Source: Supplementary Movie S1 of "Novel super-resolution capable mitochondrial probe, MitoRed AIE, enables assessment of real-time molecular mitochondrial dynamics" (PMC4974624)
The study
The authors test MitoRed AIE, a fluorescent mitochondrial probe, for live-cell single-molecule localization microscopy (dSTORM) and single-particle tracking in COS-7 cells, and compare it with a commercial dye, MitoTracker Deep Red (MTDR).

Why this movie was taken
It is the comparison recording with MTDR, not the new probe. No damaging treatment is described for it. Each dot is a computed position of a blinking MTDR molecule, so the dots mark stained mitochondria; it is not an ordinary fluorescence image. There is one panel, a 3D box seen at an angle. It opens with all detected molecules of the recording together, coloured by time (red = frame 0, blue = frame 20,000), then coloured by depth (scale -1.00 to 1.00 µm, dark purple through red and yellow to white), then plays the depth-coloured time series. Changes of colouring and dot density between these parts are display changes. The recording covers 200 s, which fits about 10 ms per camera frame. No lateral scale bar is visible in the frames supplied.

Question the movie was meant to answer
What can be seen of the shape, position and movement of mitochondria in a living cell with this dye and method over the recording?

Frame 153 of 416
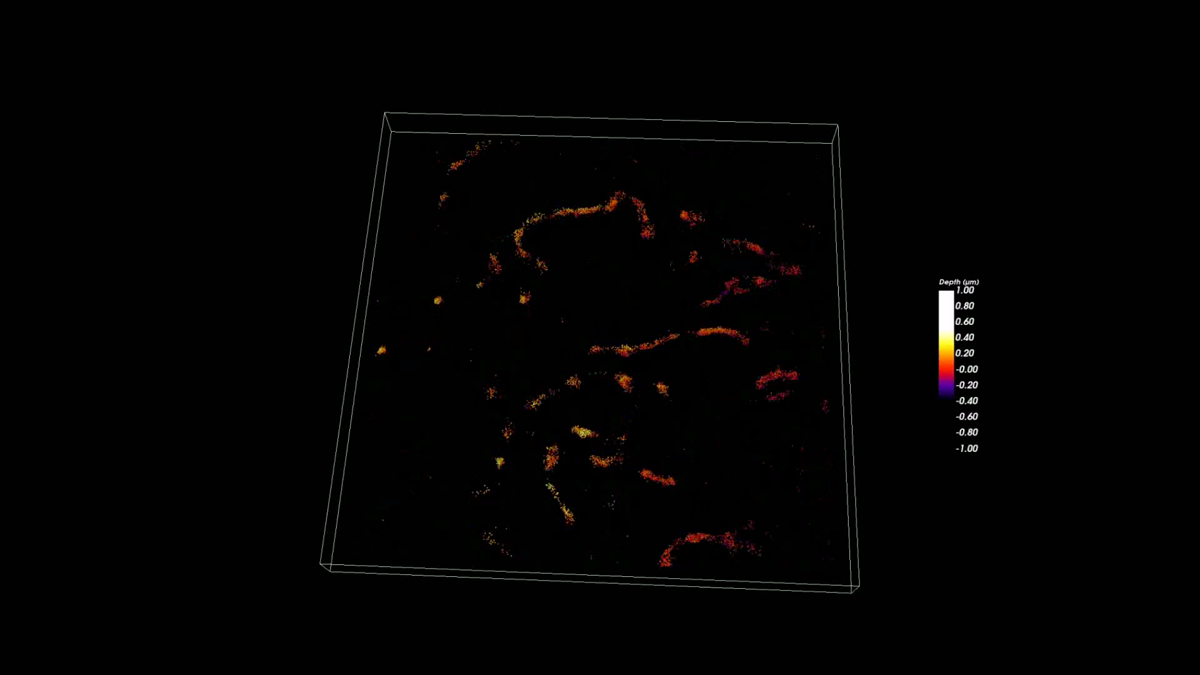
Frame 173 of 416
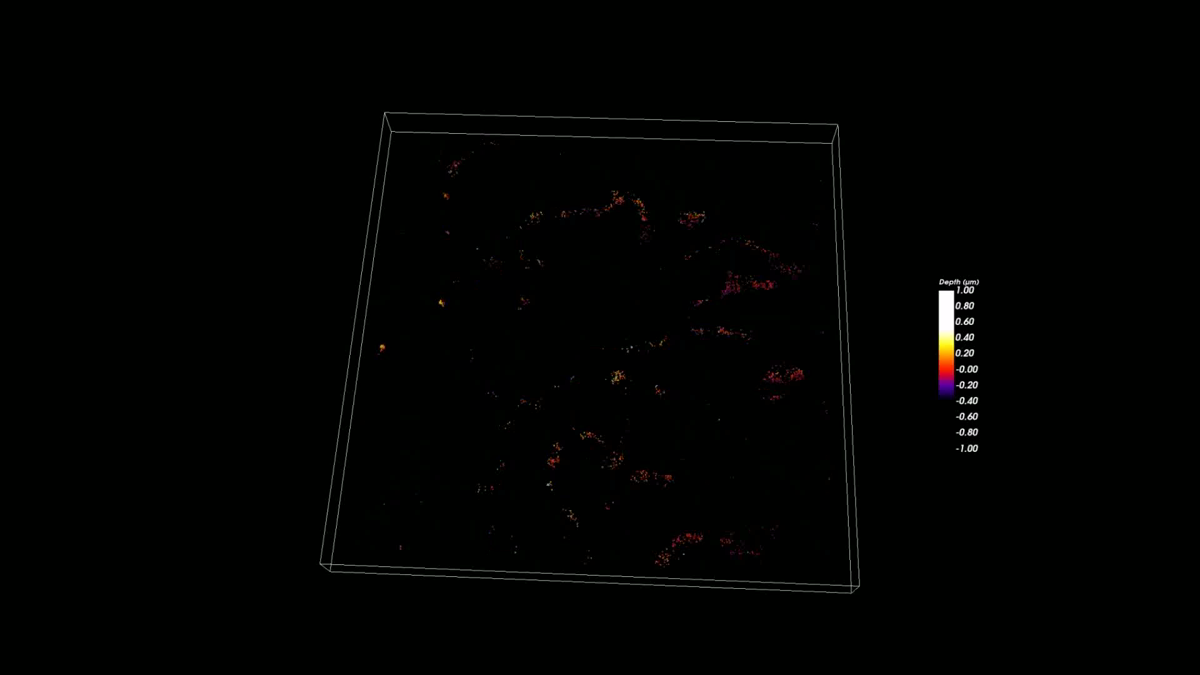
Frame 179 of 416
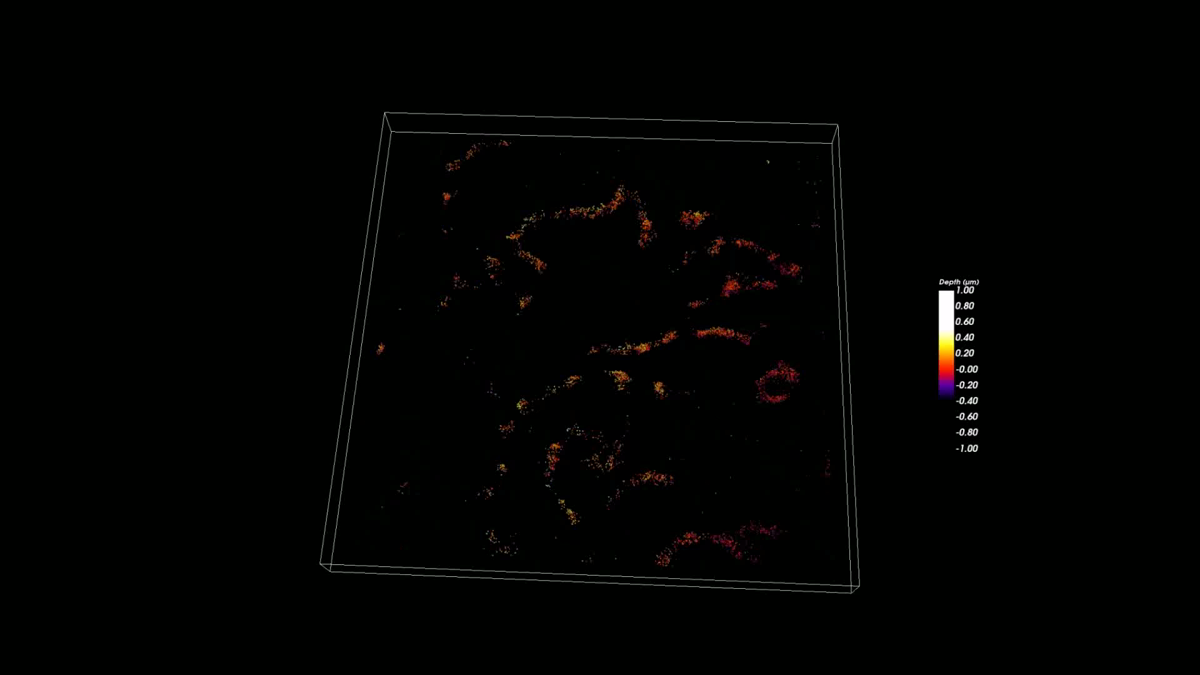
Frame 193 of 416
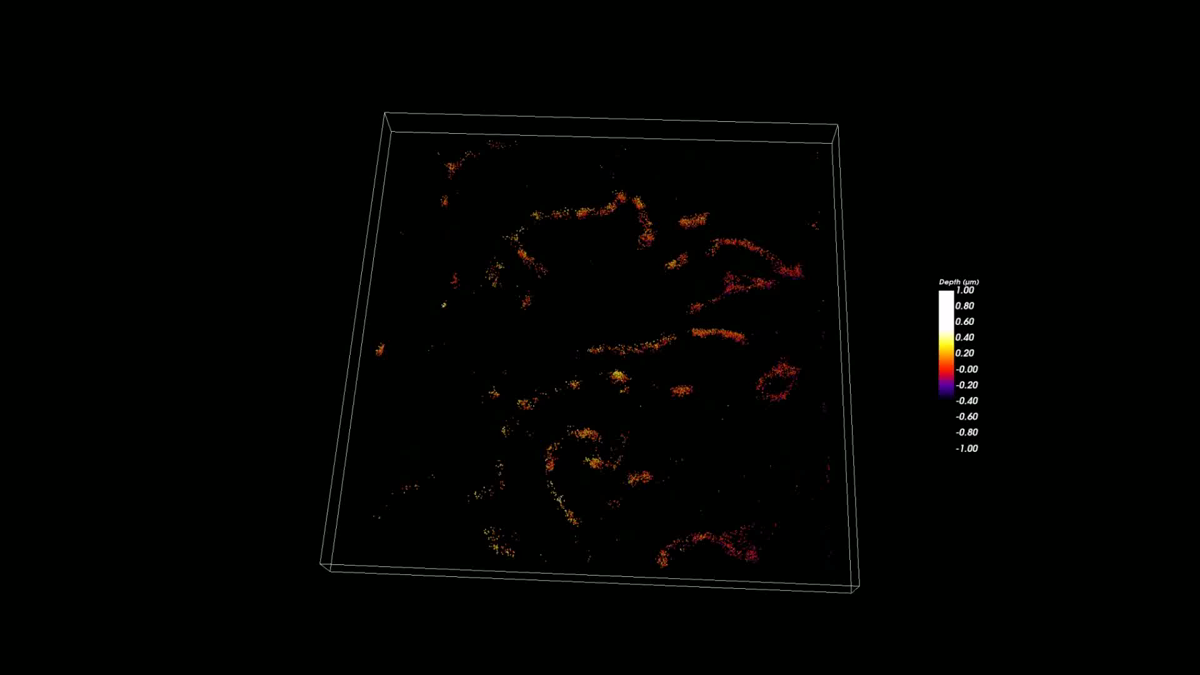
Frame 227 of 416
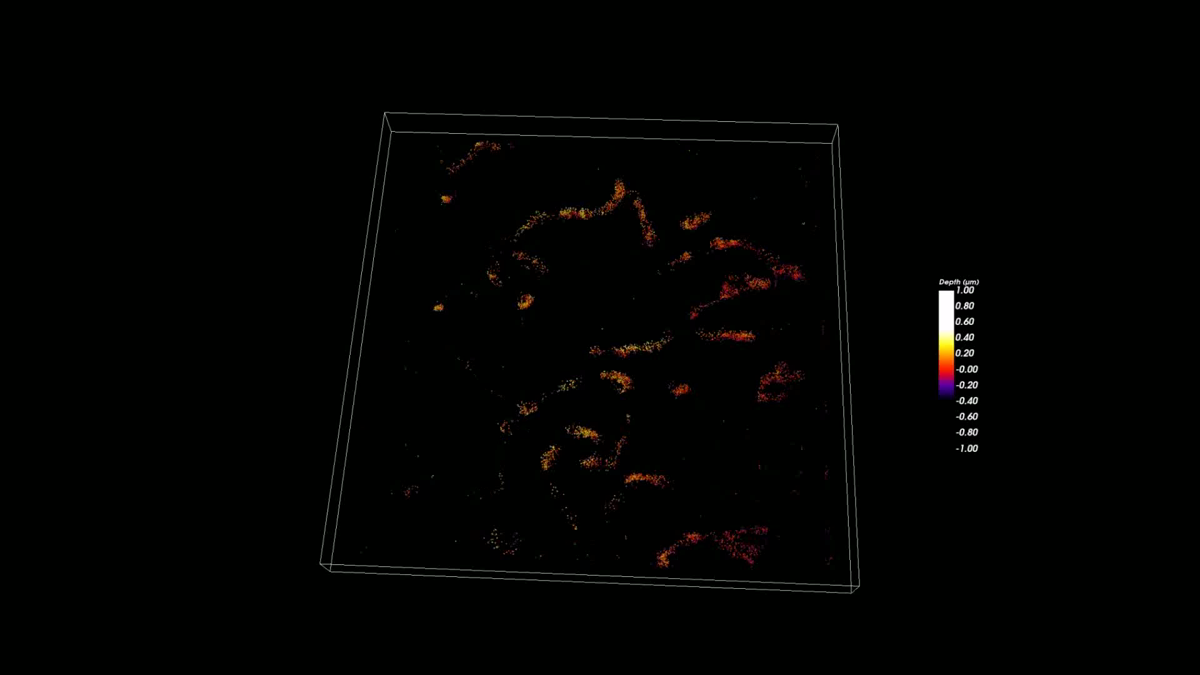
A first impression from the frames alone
A shuttle whose depth reading follows its position along the path. Seen: the short mitochondrion sits upright at 153-179, lies stretched along its path at 187 and is compact nearer the ring by 193-199. It stays there for many updates, draws back, and is near its start by 285-292. Its depth reading is lower at the ring-side position and higher again after the return, while its neighbours stay put. Known: mitochondria move bidirectionally on microtubules under opposing motors. Inference: one sloping track or an elastic tether, used in both directions, would couple depth to position and bring the organelle back. The fast outward run, long pause and slower return look more like a pull and gradual release than two similar motor runs. A depth calibration that varies across the field could also produce the coupling.

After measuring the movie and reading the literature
A small mitochondrion that dips and returns
One small mitochondrion slid sideways, waited, and went back in uneven steps past its start, and its depth reading was about 0.08 µm lower while it was away; whether that is a real dip or partly a fault of the depth scale cannot be settled here.

In one recording, one short mitochondrion makes one round trip, and the first reader's description largely holds. It rests near x = 660 px, stretches, and is compact about 23 px nearer the ring two 5 s updates later. It stays roughly 40 s and returns over about a minute.

Its depth reading changes with place. Converted through the movie's own colour bar and corrected for an upward drift shared by its neighbours, it is 0.17 µm before, 0.09 at the far site and 0.17 after. Dot brightness does not explain this, and it is the strongest coupling among 19 tracked objects. Motion is slow, so the statistics rest on few independent events: a shifted copy of the track correlates almost as well (-0.86 against -0.89).

Whether the organelle really sank is open. The smooth local tilt of the field predicts only 0.013-0.020 µm of the 0.08 µm drop, but static mitochondria in adjacent bands differ by 0.03-0.06 µm across the same positions. The reader's refuting condition is thus partly met. The organelle's depth is also nearly two-level rather than a smooth ramp, which a local step in the depth scale would produce too. Its own two ends differ little, which hints at real height change, but most of those updates lie on the flat parts and the test had no positive control. One update midway outward reads higher than six return updates at similar positions, against both a single reused slope and a fixed depth map, though it is one point. I give a real height change about 50% and a mainly instrumental one 35%. The paper describes no field correction.

The tether reading fares worse. The net return is slower than departure, but it comes in separate steps, the largest nearly as big as the outward ones, with small reversals. The organelle passes its start by 8-10 px, goes forward again and backs off. That looks more like intermittent transport than a relaxing spring, though a moving anchor could do it. In Movie S2 one small mitochondrion also leaves and returns, without visible colour change.

The authors show this movie but do not discuss the organelle; the tubule they track is in another recording. Bidirectional mitochondrial transport is well known. This is a single modest example of it. No microtubule, motor or calibration was available, so track, motors and tether are all untested. A localization table with a bead calibration, or another organelle crossing the same stretch, would settle the depth question.

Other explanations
1. Field-dependent depth calibration or a local depth-map step making most of the coupling, with real lateral transport (about 35%). For: static pairs across the same x differ by 0.027 µm (y 330-366), 0.064 (250-330) and 0.028 (200-250), although on 1-6 cells a side and on different mitochondria; the two-level depth; another mobile blob at similar x shows the same sign (centre 676,264, r 0.47 on a leftward axis). Against: the smooth local tilt is only a fifth to a quarter of the drop; the mid-outbound update reads higher than return updates at the same x (one point), which a fixed map would not give.
2. Elastic tether or pull and gradual release (about 10%). For: fast out in two updates, slower net return, stretched at departure. Against: the return is in separate steps, the largest (-9.7 px) close to the outward ones; a long plateau; overshoot of the start and a new forward excursion. A moving anchor could still produce these.
3. Focus drift as whole cause (under 3%): drift is real but rises broadly steadily, while this reading falls and then rises; coupling survives subtraction.
4. Display, density or projection effect (under 3%): same colour bar (difference up to 5 grey levels); depth unrelated to brightness (rho 0.10).
5. Two mitochondria exchanging places (under 3%): stretched intermediate and continuous track.

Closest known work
Nearest opened: PMC10011603 (passages), kinesin-1 and dynein sharing TRAK/Miro1 for bidirectional mitochondrial transport, reconstituted in vitro; same behaviour class, no depth. What is left as new here is only one example with a depth reading that may be partly instrumental.
PMC9035719 (opened, passages): 3D tracking of endocytic cargo; long-time motion quasi-2D, directed mainly laterally on microtubules; different cargo.
PMC6240104 (opened, passages): live 3D imaging of mitochondria near the surface with about 40 nm axial resolution; no shuttle in the passages read.
PMC10008531 (opened, passages): transient mitochondria-microtubule associations; it cites De Rossi 2018, 'Retraction of rod-like mitochondria during microtubule-dependent transport' (PMC6013701, not opened), possibly closest to the stretched-then-compact step.
PMC8319186 (abstract only): TRAK2 links opposing motors.
PMC10634843 (abstract only): point spread function modelling for localization and microscope characterization, relevant to the calibration rival.

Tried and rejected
Per-pixel median depth was bistable and replaced by the summed green/red ratio. A plane fit over wide radii (220-400 px) was dominated by noise (residual about 0.1 µm), so local fits were used. Drift-only was tested and rejected. Calibration-only was tested and not excluded. Spring return was tested against step sizes and overshoot and is disfavoured, not excluded. S2 blobs were tracked, but depth and screen position mix in the oblique view and many blob sizes vary; those correlations are not used. No speed in µm/s, because Movie S1 has no lateral scale. My first crop showed the wrong organelle.

